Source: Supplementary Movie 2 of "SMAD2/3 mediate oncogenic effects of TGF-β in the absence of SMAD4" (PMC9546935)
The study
The authors use human pancreatic ductal adenocarcinoma cell lines that lack SMAD4, remove or reduce SMAD2 and SMAD3, and test how the cells respond to TGF-β1, including their shape, migration and invasion.

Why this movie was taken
Most of the work uses the BxPC-3 line; this movie looks at a second SMAD4-negative line, Capan-1, after TGF-β treatment. The movie description names no genetic modification, so these are probably unmodified or control cells. It is a single panel of transmitted-light, phase-contrast-like images of cells in culture, with no fluorescent marker. There is no untreated panel beside it. The movie has 97 frames; no clock is printed, and the frame interval, total duration, TGF-β dose and time of addition are not stated for this movie. Scale bar 100 µm.

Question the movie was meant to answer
How do Capan-1 cells look, arrange themselves and move over time after TGF-β treatment?

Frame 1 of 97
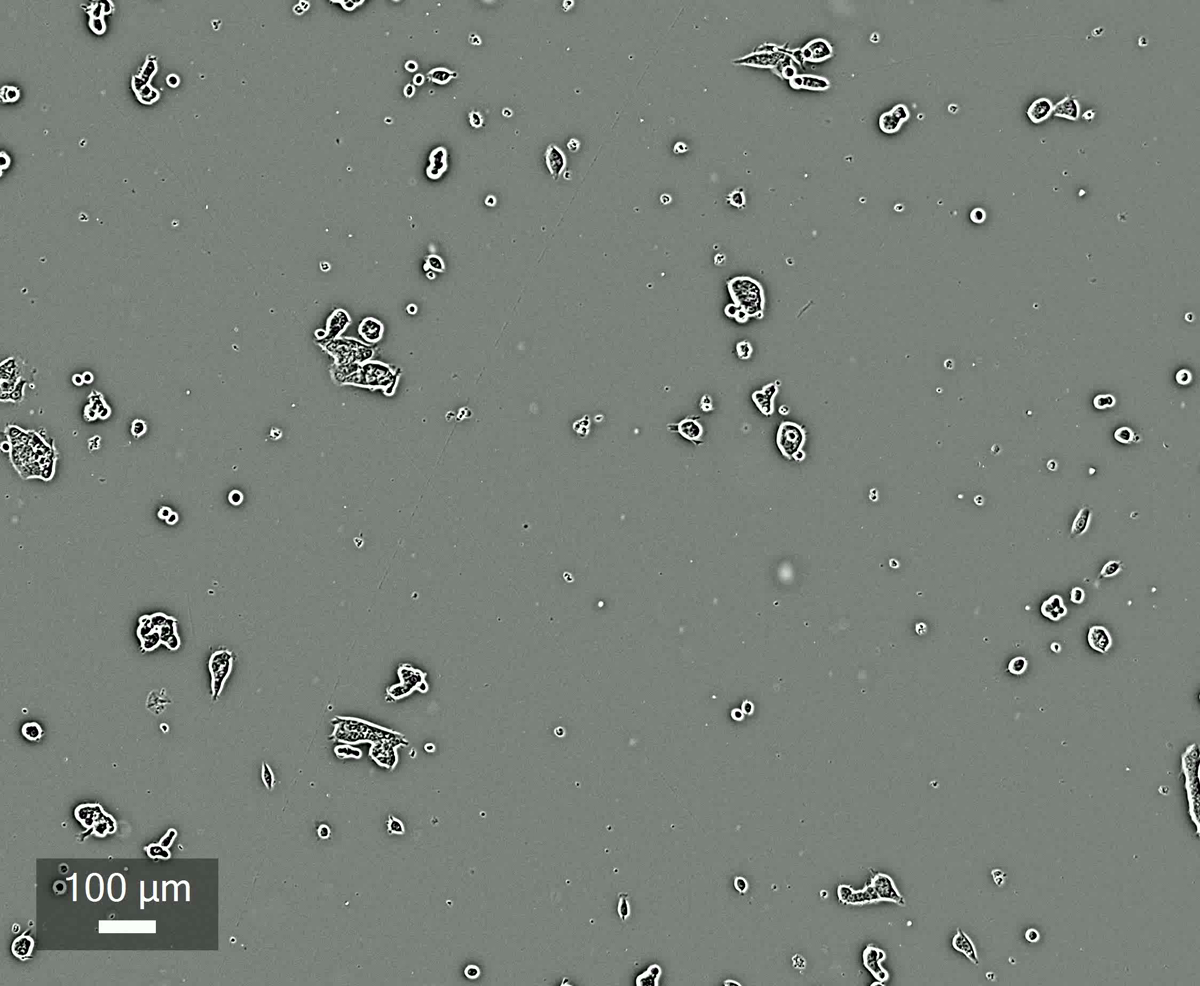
Capan-1 cells are epithelial tumour cells from a liver metastasis of a pancreatic ductal adenocarcinoma, and in culture they usually form islands held together by cadherin junctions. In cells with an intact pathway, TGF-β activates its paired receptor kinases, which phosphorylate SMAD2 and SMAD3; these join SMAD4 in the nucleus to change transcription, often loosening junctions and promoting motility. Capan-1 lacks functional SMAD4, so any response must run through SMAD2/3 acting without it, or through non-SMAD routes such as ERK, p38 or Rho GTPases. The movie asks whether such cells spread, scatter or stay together; without an untreated panel, it cannot by itself assign a change to TGF-β.

The culture is now very sparse and unevenly attached. Many cells are still compact and rounded, with the strong phase halo of thick, poorly spread bodies, probably because they were plated recently, though some may be dying and the smallest particles are probably debris. Others have gripped the substrate: a few flattened groups have broad, thin margins, and scattered single cells are spindle- or teardrop-shaped. Elongated cells are therefore present from the start, but one frame cannot show whether they are migrating or already responding to TGF-β.

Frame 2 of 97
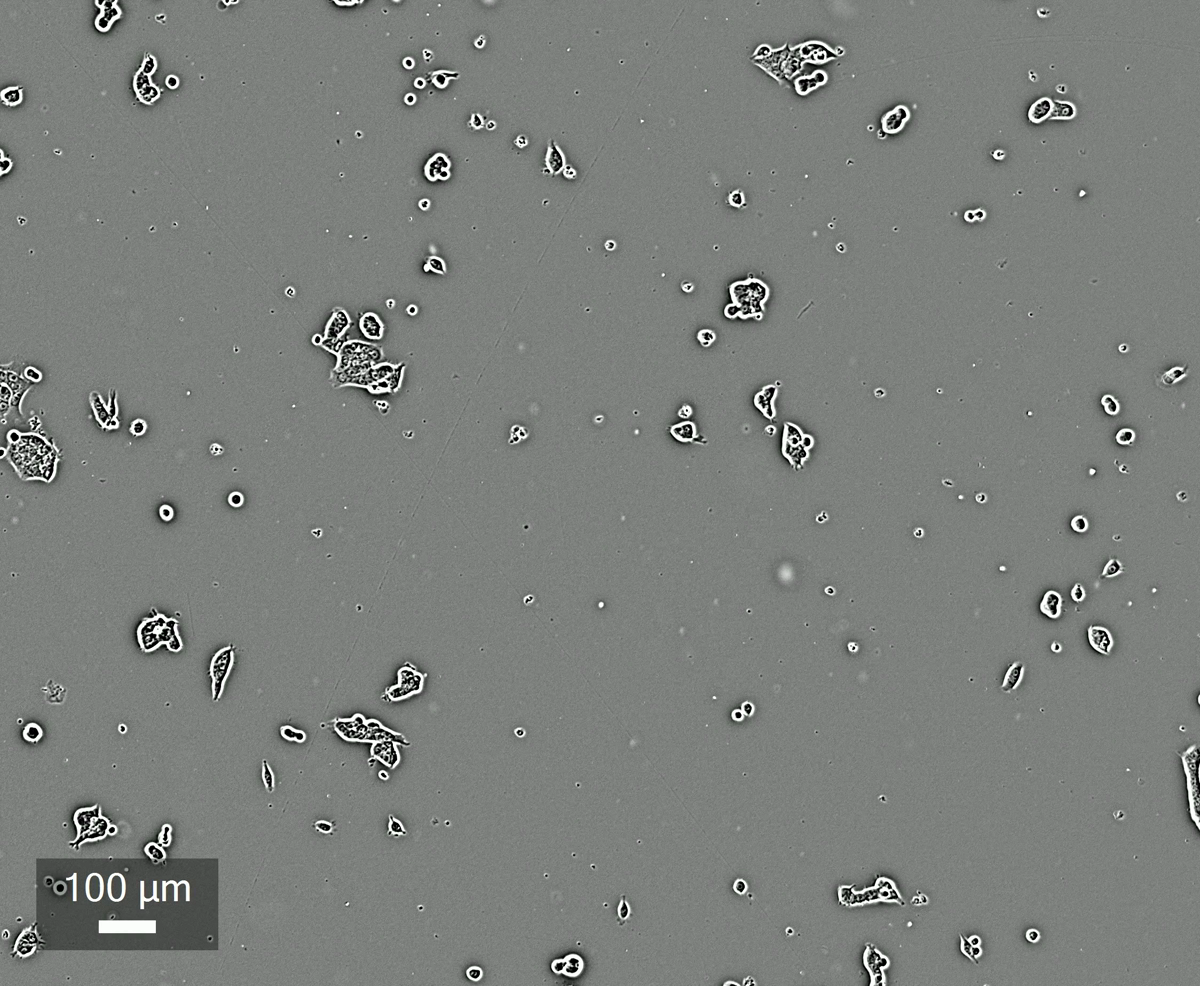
The attached cells are mainly gaining grip and remodelling their shape, with little net travel. A compact cluster near the large flattened island at the left edge has opened into a V of two elongated bodies, and another above the scale bar has pushed out pointed corners. Actin-driven protrusion and new integrin adhesions probably pull these thick cells flatter. The topmost multicellular group has rearranged from separate elongated bodies into a broader, shared sheet, so its cells are staying in contact.

The change runs both ways: on the right, one rounded cell has become a spindle while a nearby spindle has rounded up, perhaps for mitosis or through lost adhesion. Elongation here is therefore reversible and not yet evidence of a mesenchymal switch. Most larger islands hold their place, while small particles shift widely, which suggests they are loose and drifting. Ordinary post-plating attachment could explain all of this without TGF-β.

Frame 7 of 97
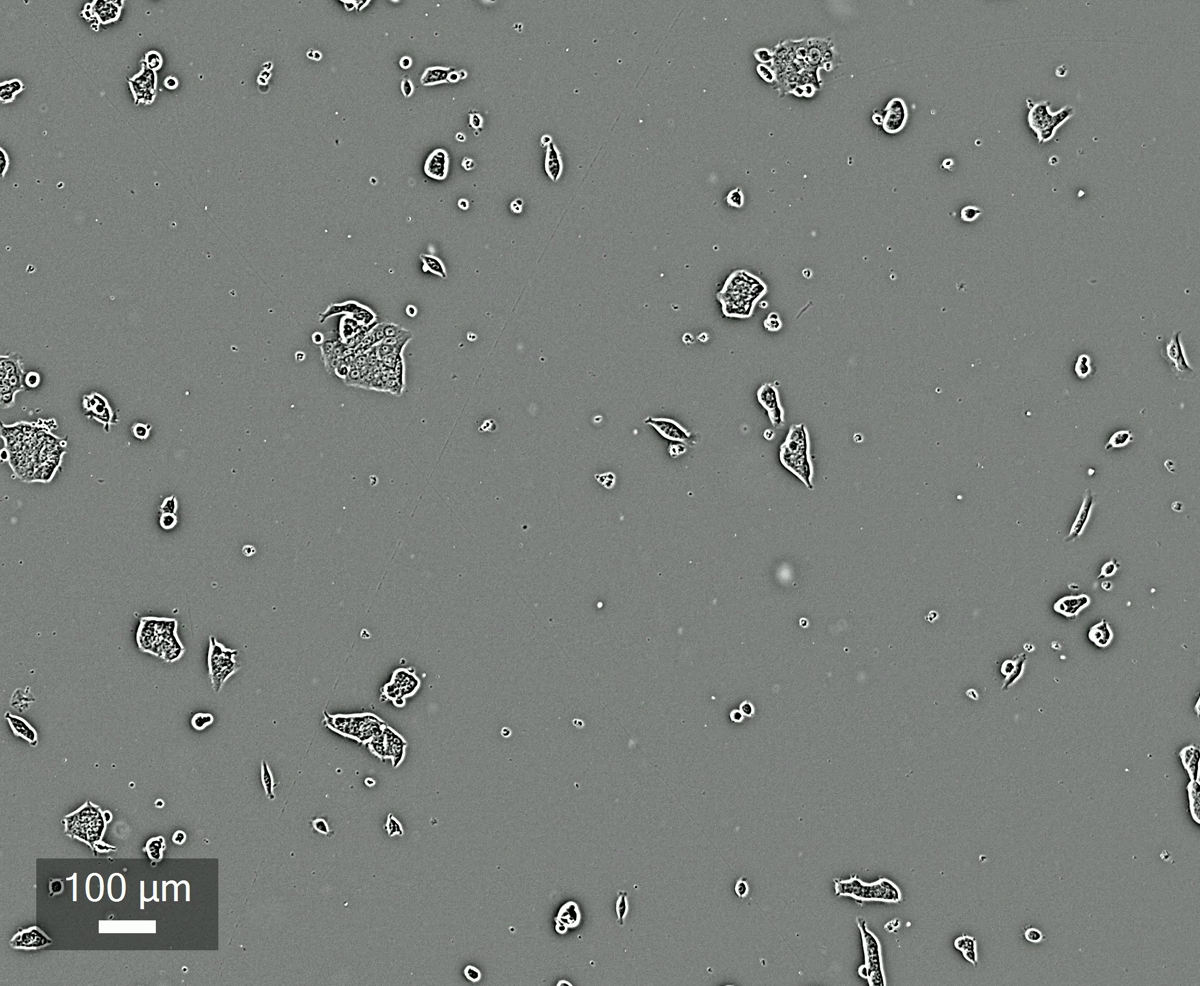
Capan-1 cells are consolidating into cohesive epithelial patches by spreading and joining, not scattering. The island left of centre flattens first: its thick lower cells merge within about two frames into a thin sheet with visible nuclei, which then widens more slowly, while two upright cells join into an arch against its upper edge. The topmost group flattens later. Smaller lobed clusters smooth into polygons, probably as cadherin contacts lengthen and actomyosin tension straightens their outer edges; the straight or inward-bowed margins fit that, though junctions and actin are not labelled.

Isolated cells respond differently. Several rounded ones extend into spindles, including one near the centre and a very slender one on the right, while the lower-left spindle broadens into a multi-pointed cell. With no neighbour to join, a cell probably polarises along its few adhesions. The V noted earlier closed again by the next frame, so it was a passing shape, not lasting spreading. Spreading still explains all this without requiring TGF-β.

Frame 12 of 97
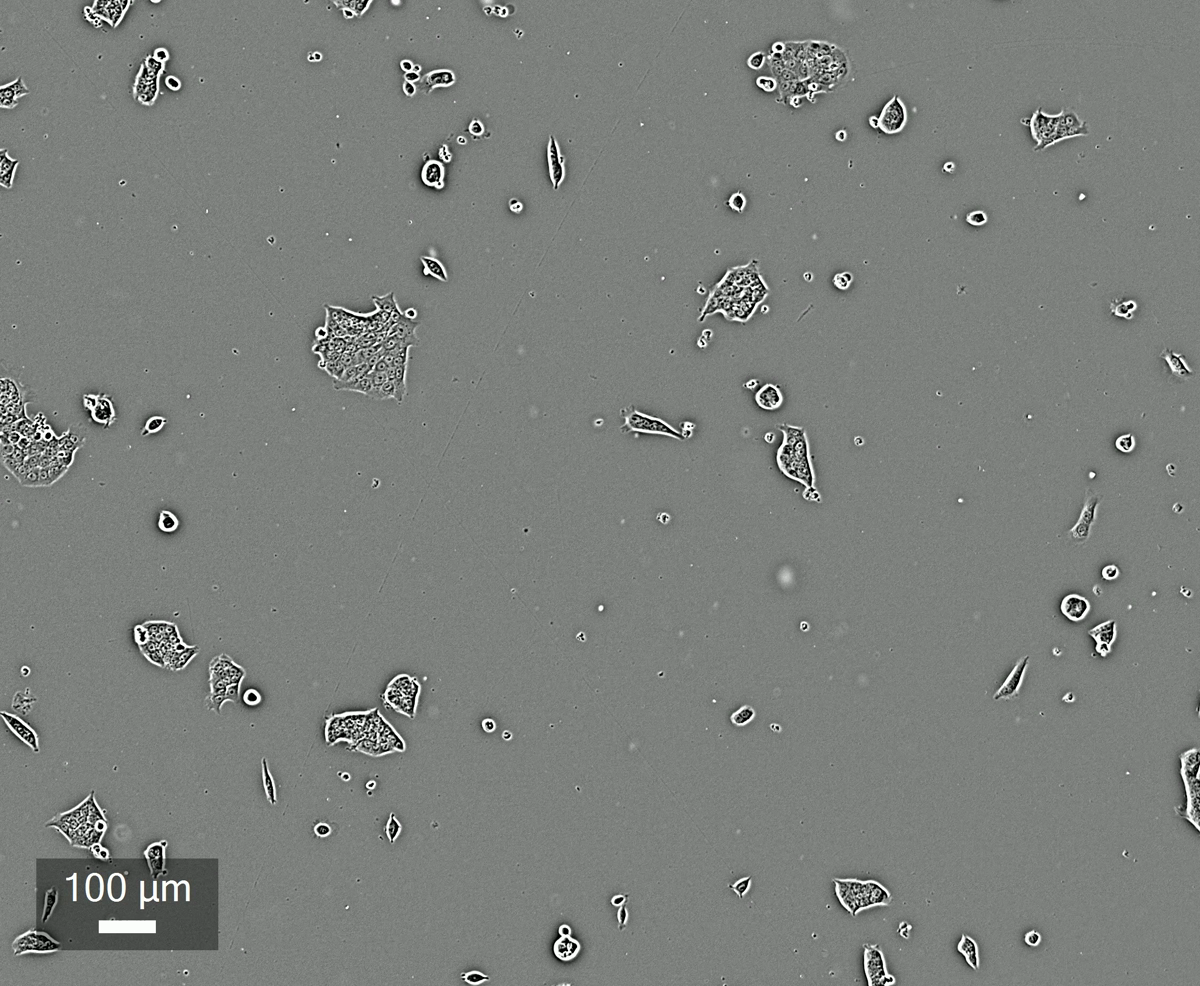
Capan-1 cells are still building epithelium, now by fusing neighbouring groups into shared sheets as well as by spreading. In the island left of centre, the two arched cells sink into its upper edge over about two frames and can no longer be told apart from the sheet by the next. Their thick bodies probably flatten as new cadherin contacts form and basal adhesions widen. The two islands at the left edge touch and become one patch, with bulky, rounded cells still piled along the seam.

Small groups change shape as units: the long cluster at lower left shortens into a compact polygon, and the central one flattens and puts out pointed corners without visibly releasing cells. Such points are probably traction sites at the free edge, not necessarily the start of scattering.

Single cells remain changeable. An elongated cell right of centre rounds up, while another at lower right stretches into a clean spindle. If TGF-β is acting, it has not yet visibly overridden cohesion.

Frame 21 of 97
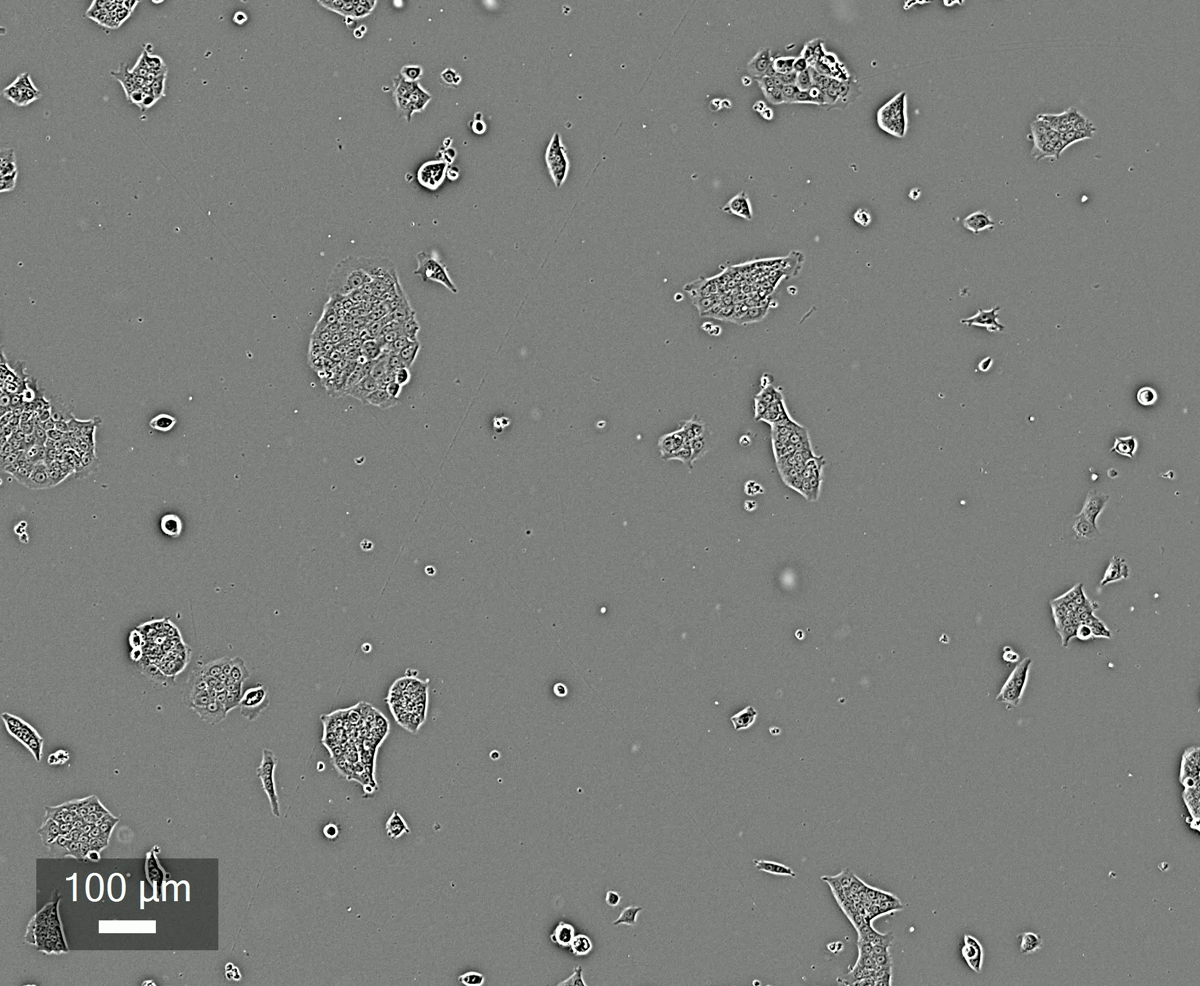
Capan-1 cells are now enlarging their epithelial islands by capturing neighbours across short gaps. A clump beside the left-edge island touches it within a frame, stretches into a tongue about two frames later, then disappears into the sheet, while the piled cells along the old seam largely flatten. Two groups at the bottom edge bridge and stay joined; right of centre, a rounded cell contacts the long cluster, then spreads as its cap. Protrusions probably make first contact, and cadherin adhesion and cortical tension then hold and reshape the newcomers.

The island left of centre has filled its notched upper edge with a thin, convex margin, suggesting that lamellipodial spreading there now outweighs edge tension. Spreading is not uniform: late in the interval the topmost sheet bunches into thick cells along its upper side, probably by local contraction or detachment. Loose particles across the whole field begin shifting at the same time, from frame 20, so a physical disturbance of the culture may have helped loosen it.

Several singles remain spindles, and one at left stays rounded, so elongation is persisting mainly where cells lack neighbours. Collective cohesion still prevails over scattering.

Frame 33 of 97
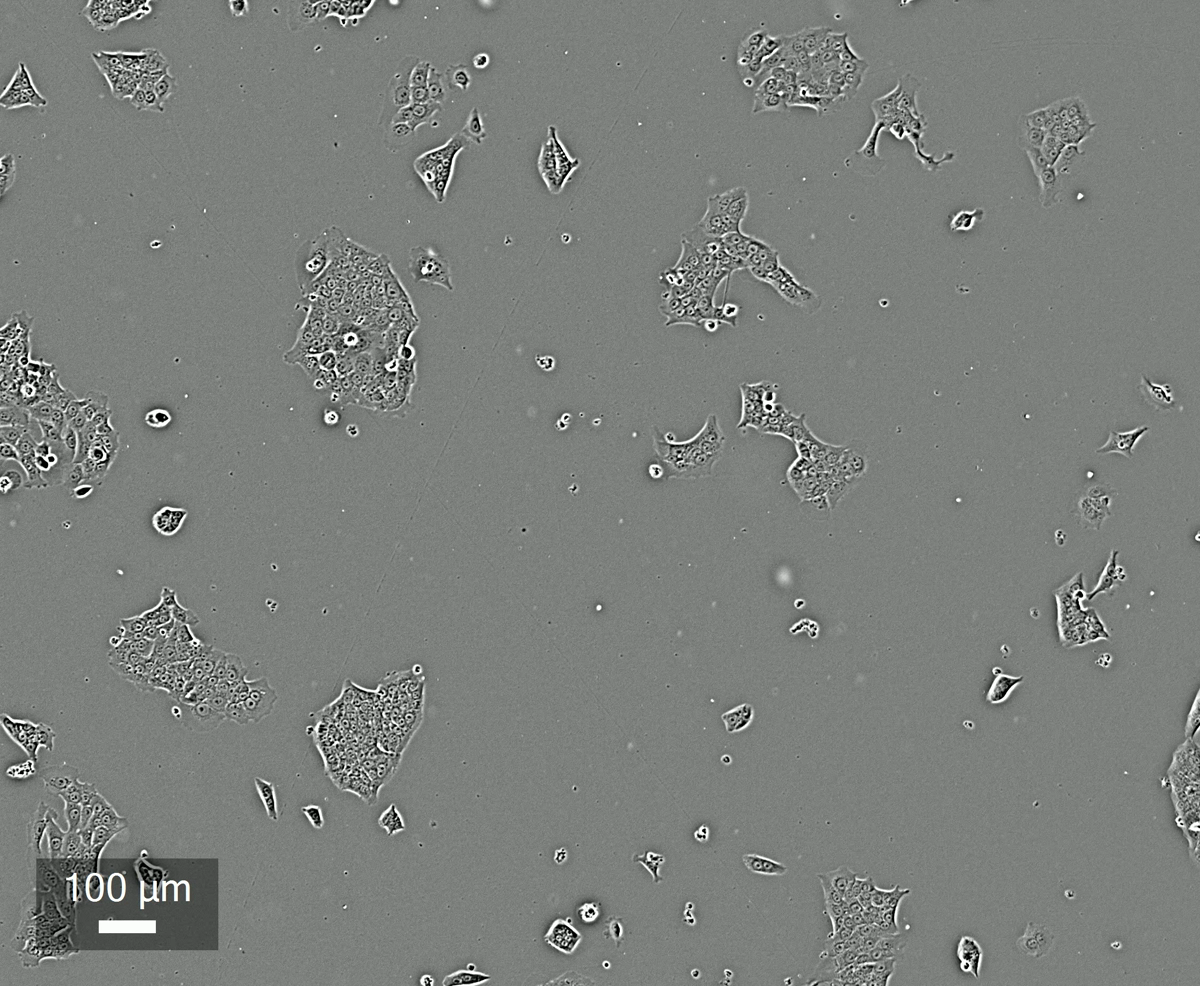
Capan-1 cells are still fusing islands, but some islands are now also being pulled out of compact shape. At lower left, a thick clump touches its flatter neighbour within about two frames and flattens as the joint widens. The adjacent pair meets slightly later, then erases its narrow waist within a few frames, as expected if cadherin contacts zip up while tension straightens the shared edge. The island left of centre grows by nearly half without absorbing another island, yet its nuclei stay closely packed, so division probably adds to spreading.

Elsewhere, the lens-shaped island above centre first arches, then extends broad arms with a thin strand between them. The long cluster below it bends and narrows, and a compact body near the topmost sheet spreads, then sends out slender legs. Probably opposing free edges generate traction while junctions hold, so the group stretches without cells clearly leaving. This could be an early TGF-β motility response or ordinary collective movement.

A gap opens inside the left-edge sheet midway and largely refills. The topmost sheet has spread again, so its bunching was a reversible contraction or partial loss of adhesion.

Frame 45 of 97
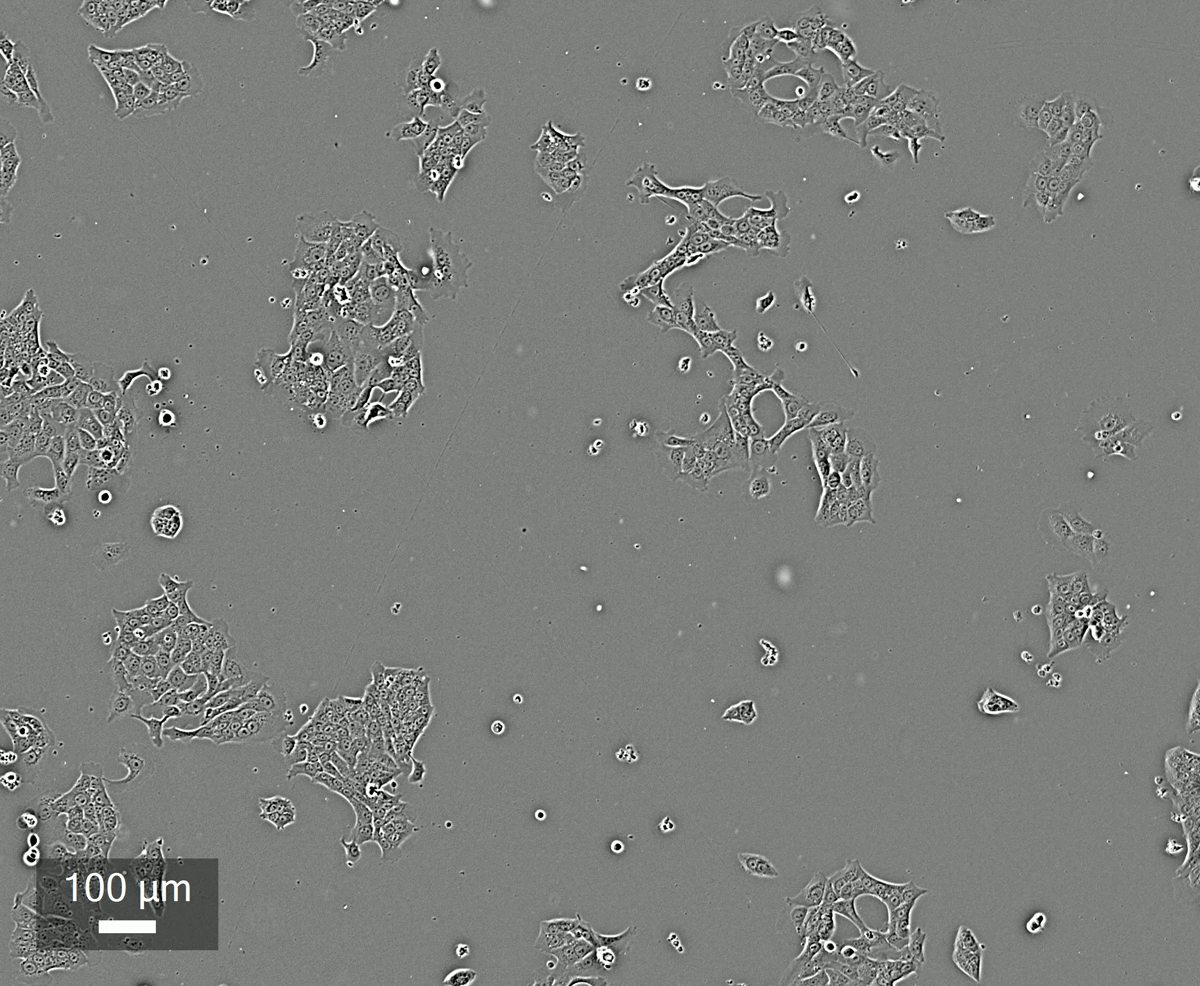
The Capan-1 islands are loosening into stretched, branched networks, and the first cells are being released from their arms. The lens-shaped island's long arm draws out to a thread within two or three frames and leaves a flat cell isolated by frame 37; the slender legs of the topmost sheet's neighbour are replaced by separate small cells nearby. The lens-shaped island then bows into a C and, in the last few frames, thins into branching chains that reach the cluster below. The topmost sheet opens a lasting hole as it joins its spindly neighbour, and holes appear late in the lower-right sheet and the central network. Traction from opposing edges probably now exceeds what some junctions can hold. Cell death could also start a gap, and loose particles become restless again from frame 43, so disturbance may have contributed to the late holes.

At lower left, one island opens a slit lined by elongated cells without dividing; a hooked cell extends from it and then lies apart, probably detached. Its neighbour sends a narrow stalk that captures a small group and broadens into a bridge.

Cohesion now coexists with elongation and limited release, resembling a partial epithelial–mesenchymal state. That suits SMAD4-independent TGF-β signalling, but cannot be attributed to it without a control.

